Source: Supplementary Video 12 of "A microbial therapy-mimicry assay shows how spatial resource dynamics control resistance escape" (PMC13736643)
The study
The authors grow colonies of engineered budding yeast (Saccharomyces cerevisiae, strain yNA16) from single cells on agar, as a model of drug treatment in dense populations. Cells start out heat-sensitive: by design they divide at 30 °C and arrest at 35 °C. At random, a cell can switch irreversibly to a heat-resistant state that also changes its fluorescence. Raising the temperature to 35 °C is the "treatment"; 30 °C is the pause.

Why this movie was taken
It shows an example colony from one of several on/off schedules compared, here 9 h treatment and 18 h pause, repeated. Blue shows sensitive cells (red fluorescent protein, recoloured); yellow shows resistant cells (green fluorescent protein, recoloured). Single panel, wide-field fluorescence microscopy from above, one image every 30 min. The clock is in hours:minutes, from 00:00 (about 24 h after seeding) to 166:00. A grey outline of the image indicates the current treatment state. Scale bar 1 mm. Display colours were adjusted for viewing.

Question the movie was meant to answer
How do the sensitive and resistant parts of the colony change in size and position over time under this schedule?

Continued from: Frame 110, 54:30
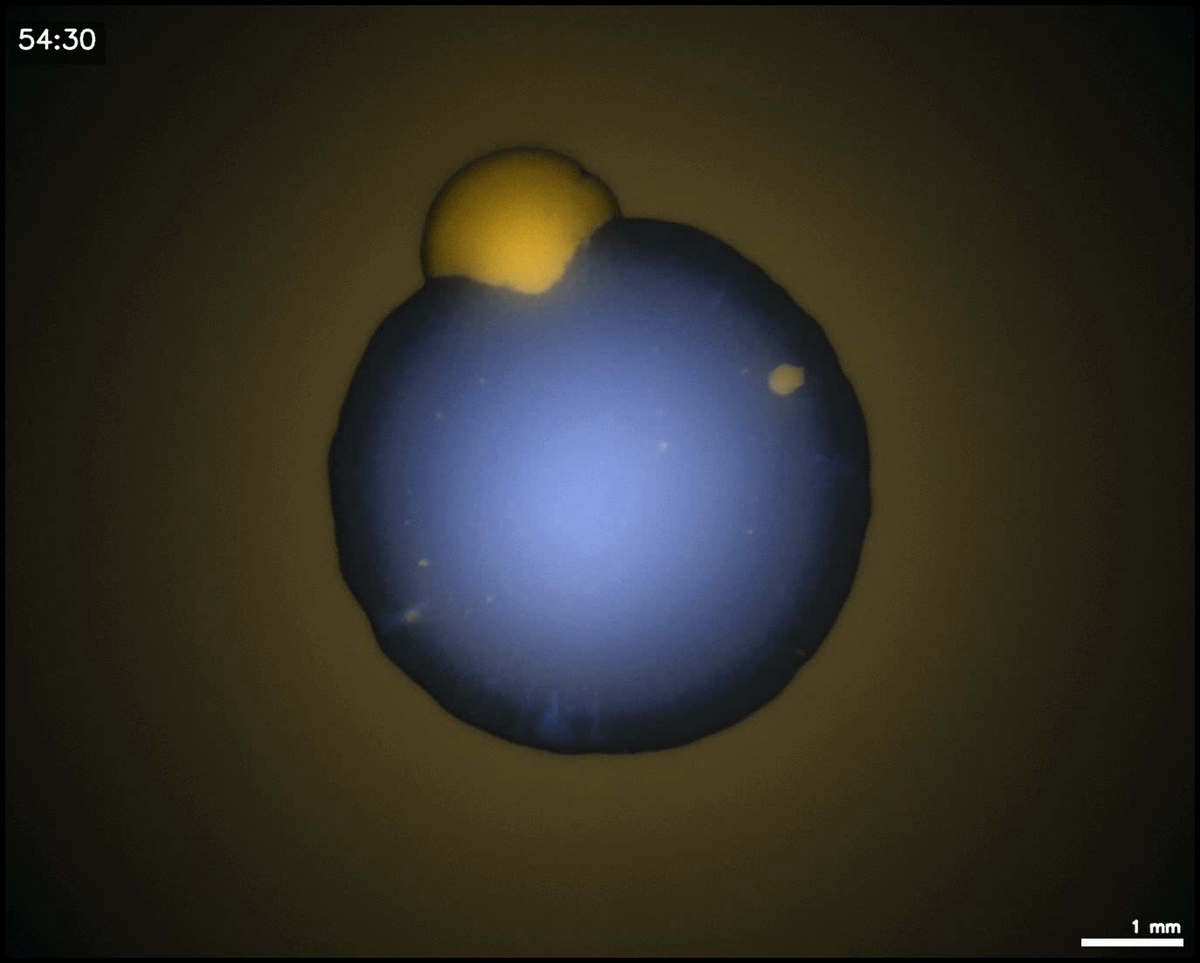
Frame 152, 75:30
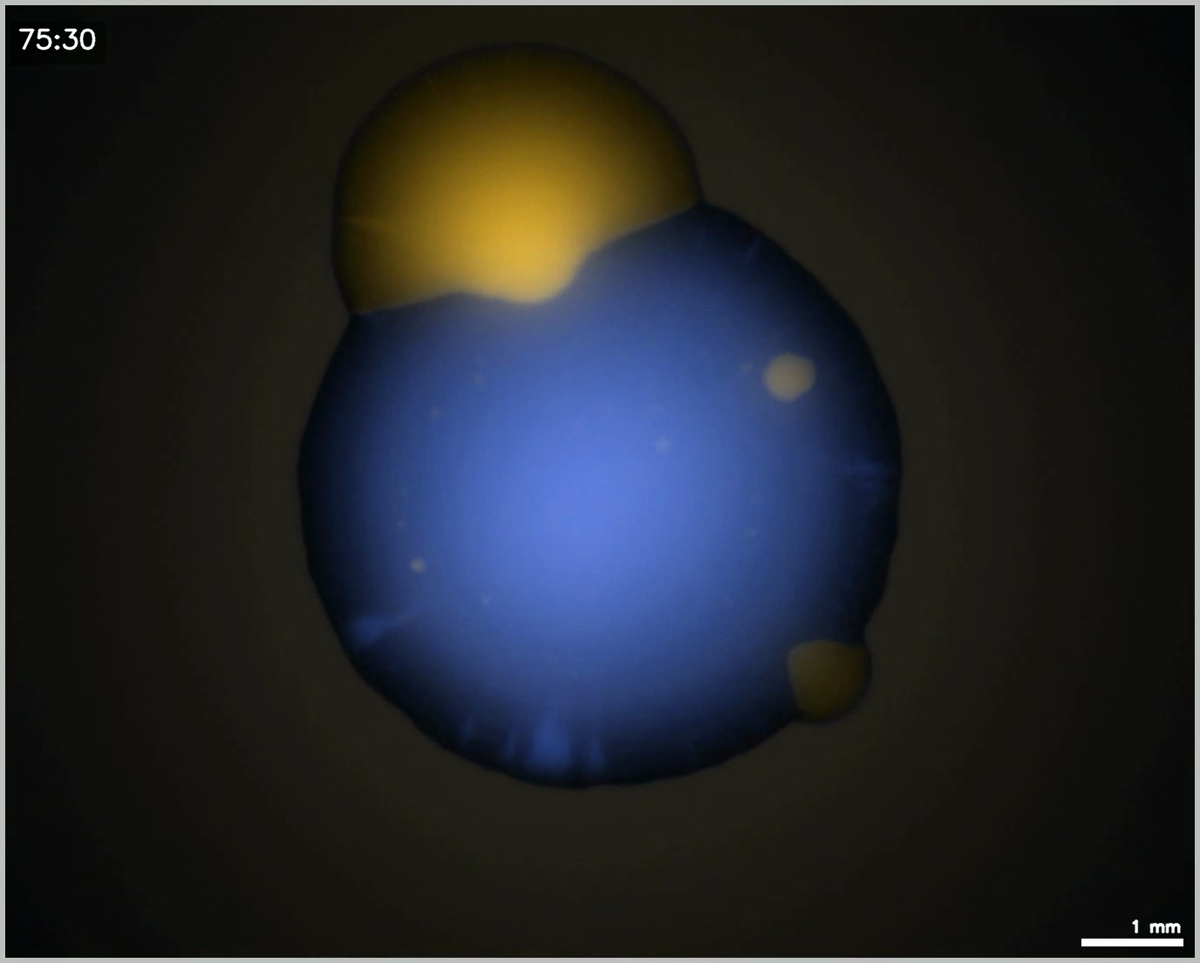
Heat arrest has outlasted the heat, and resistant cells at the free edge use the pause to expand. The sensitive radius gains only about 0.01 mm per hour until roughly 65:00, then picks up, reaching about 0.03 between 72:00 and 75:30 although the outline shows heat is back on. This repeats the previous cycle and supports a slow recovery and a slow onset of arrest.

The escaped clone advances steadily at nearly 0.05 mm per hour. It widens from 2.0 to 3.6 mm, spreading sideways over fresh agar, and its lead roughly doubles to 1.4 mm while its deep inner border moves little. A second clone now breaks out on the opposite flank, growing from a faint rim speck, already present at 54:30, to a 0.8 mm bulge.

Resistant lineages behind the rim do poorly. The older buried clone grows only from about 0.34 to 0.47 mm, one small interior speck only from about 0.08 to 0.13 mm, and the streak-covered clone near the other flank fades almost out of sight, probably overlain by sensitive cells. Reaching the edge while sensitive neighbours are stalled therefore probably decides escape.

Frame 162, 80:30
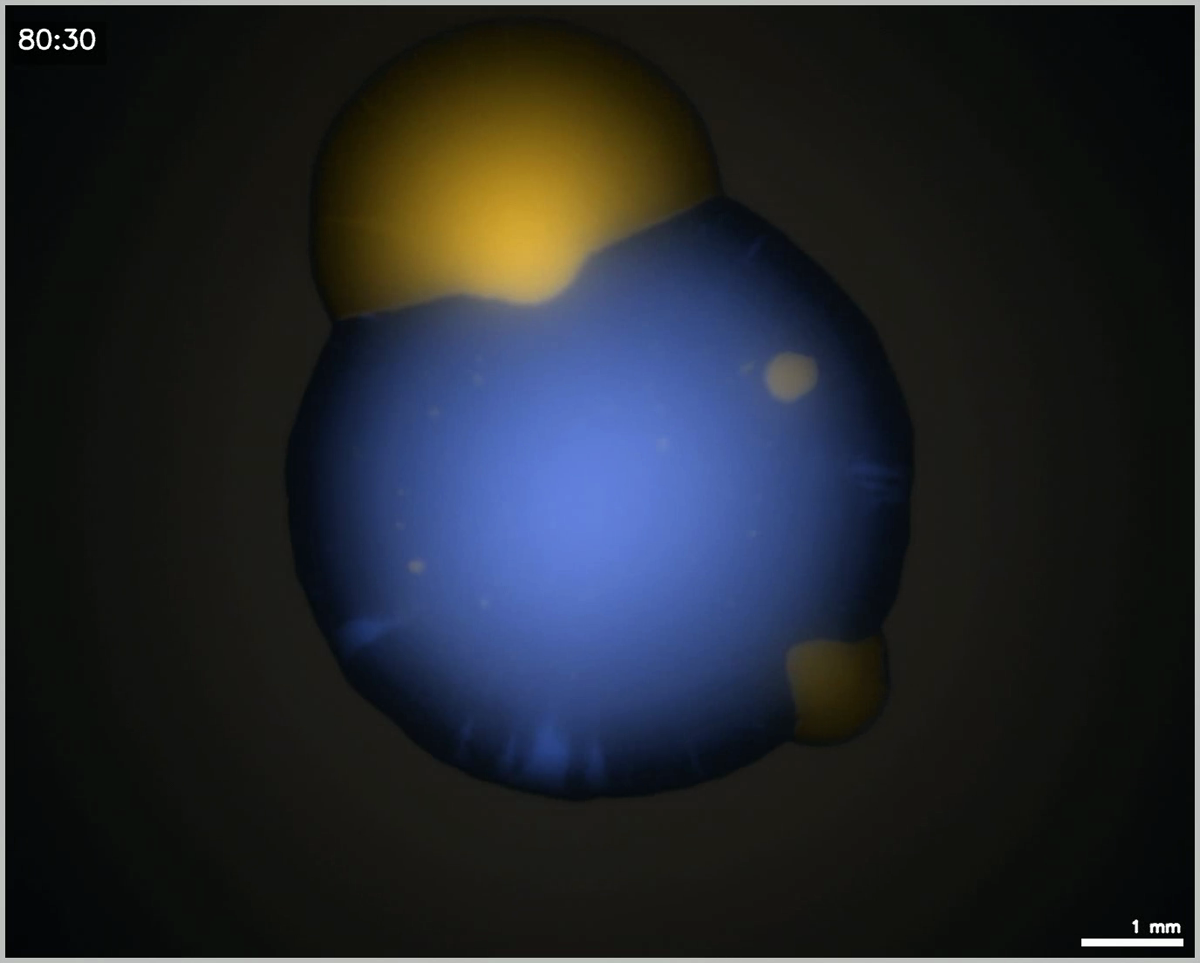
Heat is still on, and sensitive cells are slowing but not fully arrested, so both populations grow, the resistant one roughly twice as fast. The sensitive radius gains about 0.13 mm in 5 h, falling from about 0.031 mm per hour in the first half to 0.020 in the second: arrest is again building hours after the switch. The matching stretch of the previous treatment gave 0.030 overall against 0.026 now, so sensitive recovery is slightly weaker. Incomplete recovery from repeated arrest could explain that, but an untreated colony in the same study also slows with age, so growing nutrient depletion is at least part of it.

The large resistant clone holds about 0.05 mm per hour at its tip and widens from 3.6 to 4.0 mm. Its junctions with the sensitive rim run outward and slightly around the colony, taking rim from sensitive cells, while its deep border stays nearly fixed: competition is settled at the front, not inside.

The second escaped clone grows from 0.8 to about 1.0 mm, its outer edge outrunning the neighbouring rim. The buried clone barely enlarges, and the smaller specks stay static, as expected for confined cells.

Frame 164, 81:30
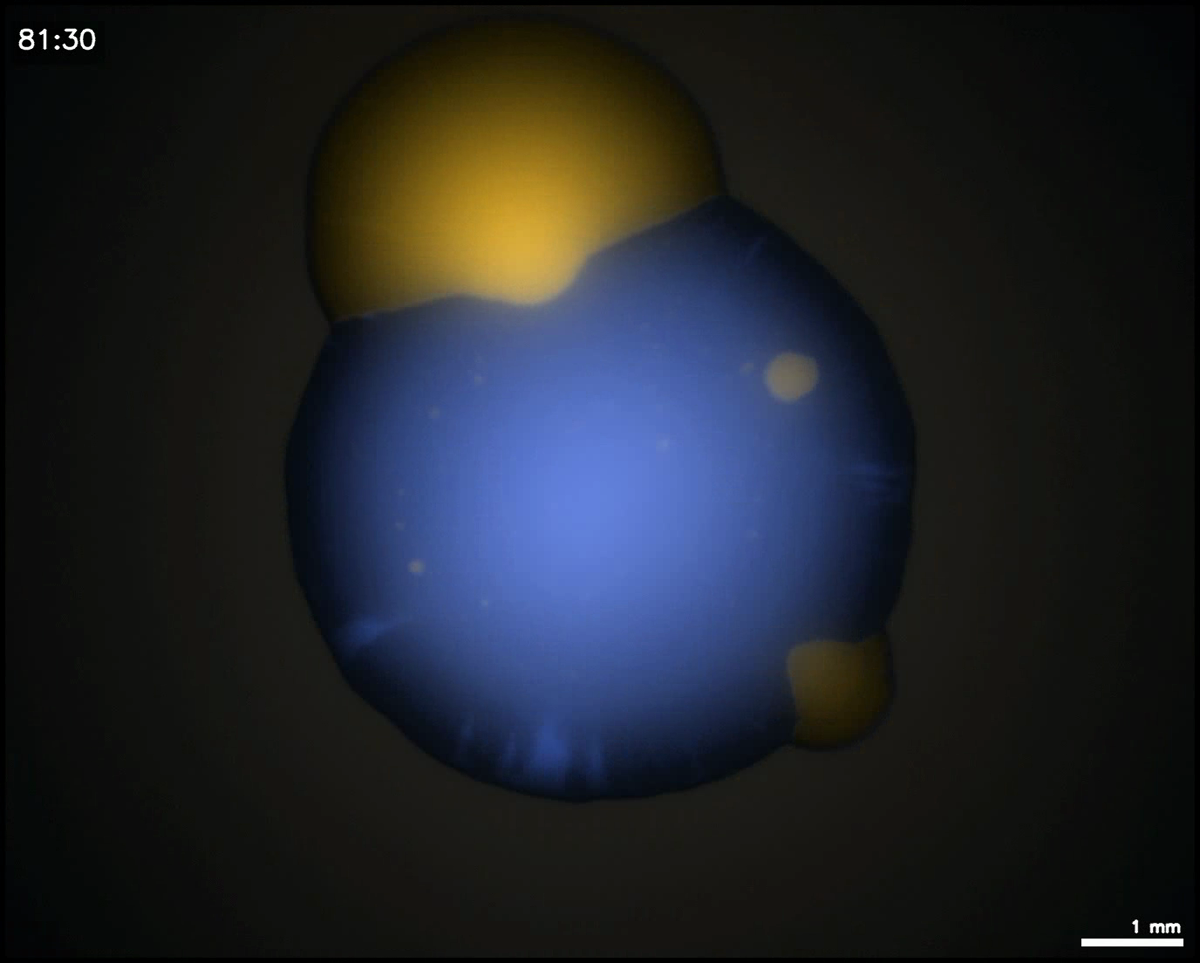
The heat ends with the sensitive population only creeping outward while resistant cells at the free edge keep growing. The outline is still present at 81:00 and gone by 81:30, so this hour's growth mostly reflects late treatment. The sensitive radius gains only about 0.02 mm, close to the measurement limit and similar to the end of the previous treatment. This is consistent with arrest building late, but does not show a complete stop. If earlier cycles are a guide, it will persist into the pause.

The large resistant clone widens from about 4.0 to 4.1 mm, its outer edge advancing roughly 0.04 mm, while its deep border stays fixed. The second escaped clone also pushes its free edge out by about 0.05 mm. The buried clone does not measurably enlarge, so resistance without access to open agar still gives little growth.

The brief GFP-channel brightening at 81:00 also covers bare agar. It recurs exactly 27 h after the earlier one, suggesting an imaging effect tied to the temperature cycle rather than switching.

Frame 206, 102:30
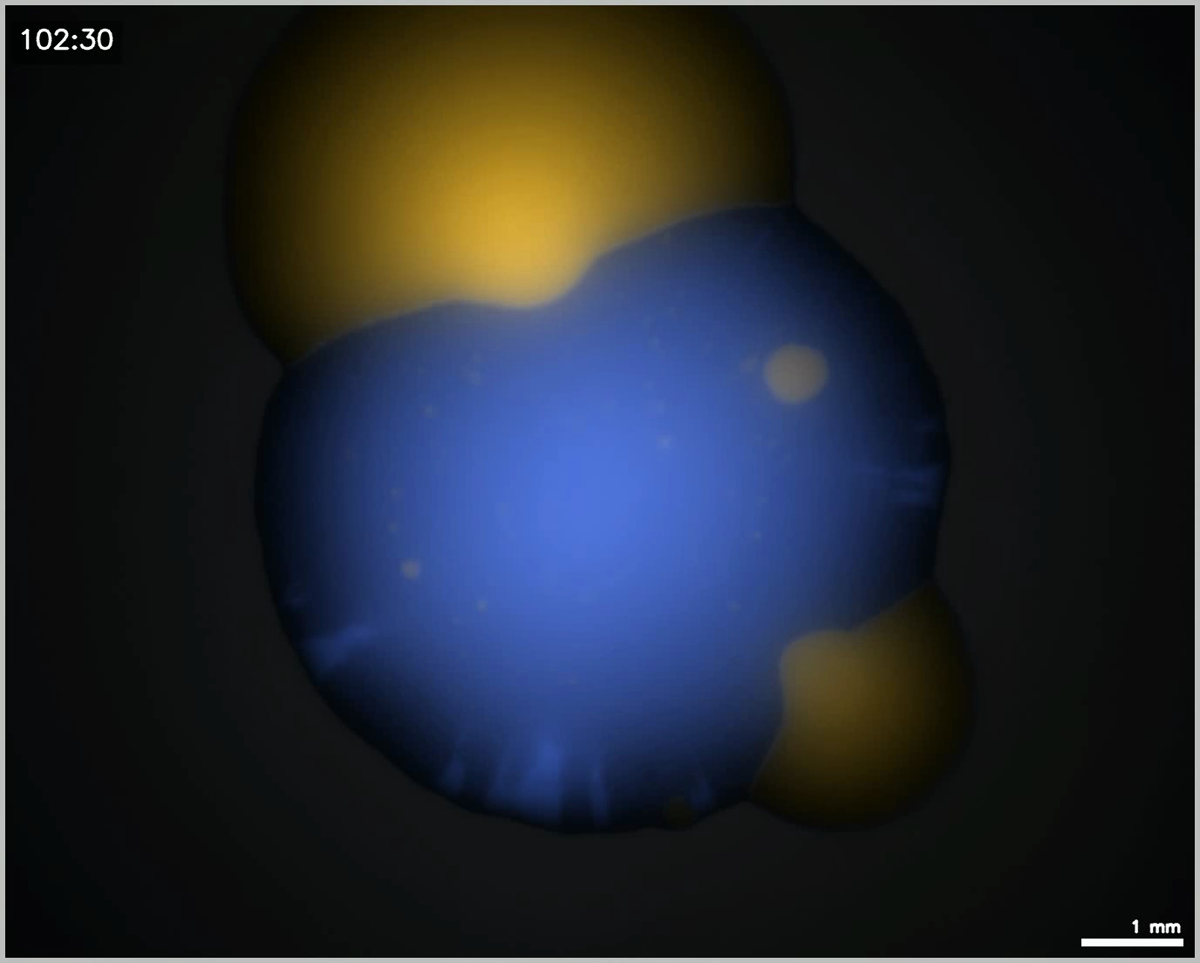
The sensitive population goes through a third slow recovery, while resistant cells at the free edge grow through it. The sensitive radius gains only about 0.01 mm per hour until 95:30, then about 0.025, with no slowing by 102:30 although heat is back on from 99:00. The pause is thus mostly spent recovering, and much of the regrowth falls within the next treatment.

The large resistant clone widens steadily from 4.1 to 5.6 mm. Its rim junctions now wrap sideways around the sensitive flanks, probably because its faster front claims nearby agar first; its tip left the field at about 85:00. The second escaped clone advances nearly 0.04 mm per hour, and its share of the rim spans roughly 2.8 mm, up from 1.5. The buried clone only reaches about 0.6 mm as the rim recedes further.

A faint GFP patch, discernible from about 93:00, lies at the rim between the second clone and the bright sensitive streaks. It is probably a third clone already at the edge, positioned to escape if its neighbours stall again.

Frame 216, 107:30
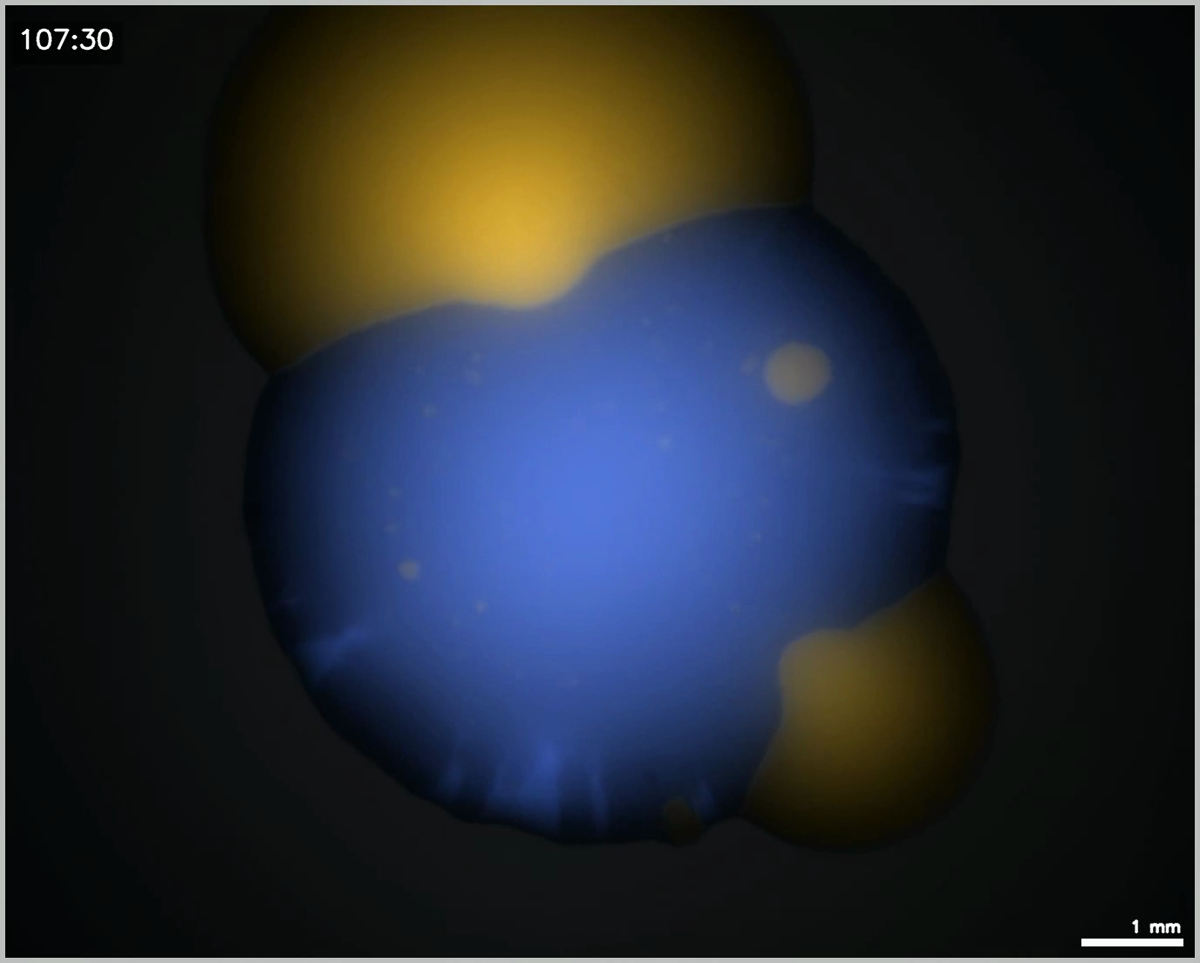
Heat is on throughout, yet the sensitive population still creeps outward, so arrest remains incomplete late in treatment. Its free edge gains about 0.11 mm, or 0.021 mm per hour. The same stretch of the two previous cycles gave 0.030 and 0.026, so regrowth is weakening from cycle to cycle. Incomplete recovery could cause this, but so could shared nutrient depletion, because an untreated colony in the same study also slows with age. A slight slowing within the interval, of about 0.005 mm per hour, fits arrest building up.

Resistant cells on open agar go faster. The large clone widens from 5.6 to 5.9 mm, nearly 0.04 mm per hour on each flank, while its deep border stays nearly fixed. The second escaped clone advances about 0.04 mm per hour, and its share of the rim grows from roughly 2.8 to 3.2 mm. Both are a little faster than in the pause before, perhaps because warmth speeds cells that do not arrest.

The faint rim patch is now clearly a third GFP clone, about 0.35 mm across and still level with the front. The sensitive strip separating it from the second clone has narrowed, so its space may soon be squeezed from that side. The buried clone barely enlarges, reaching about 0.63 mm, probably because sensitive cells keep it from the edge.

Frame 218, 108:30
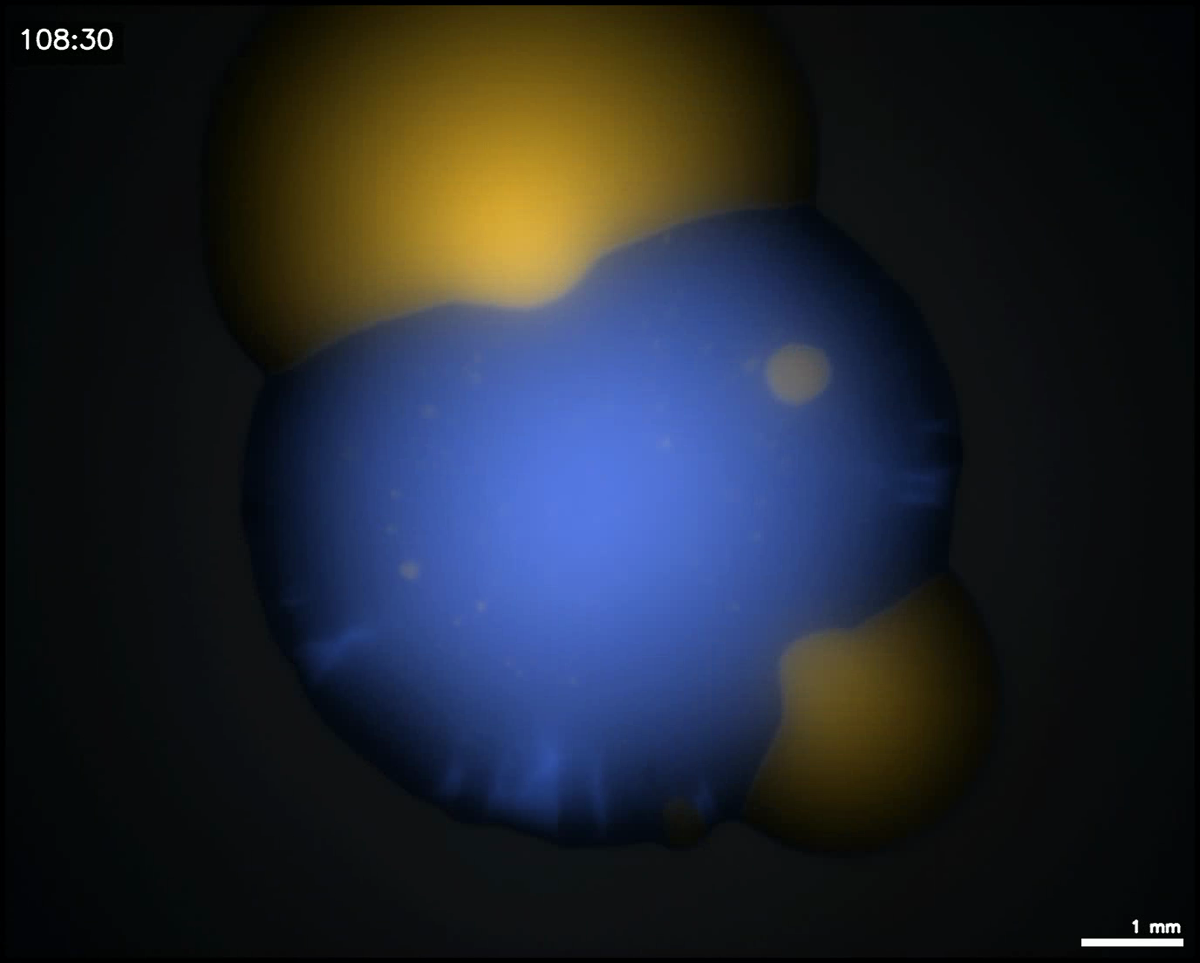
The fourth complete heat period seen here ends with the sensitive population still creeping and resistant cells at the free edge still growing. The outline is present at 108:00 and gone by 108:30, so this hour's growth mostly reflects late treatment. The sensitive edge gains only about 0.02 mm, near the measurement limit and much like the final hour of the two previous treatments. Arrest is therefore still incomplete after 9 h; if it deepens as before, the real stall will come during the pause.

The large resistant clone widens by roughly 0.05 mm and the second clone's outer edge advances about 0.03–0.04 mm, while their deep borders stay fixed. The third clone remains level with the rim, so it has edge access but has not yet outrun its sensitive neighbours. The coming stall is probably its chance to bulge out. The buried clone does not measurably enlarge.

At 108:00 the fluorescence balance shifts across the whole field, while the large clone itself looks dimmer; it reverses within one frame, 27 h after the last such shift, so it is an imaging effect rather than switching.

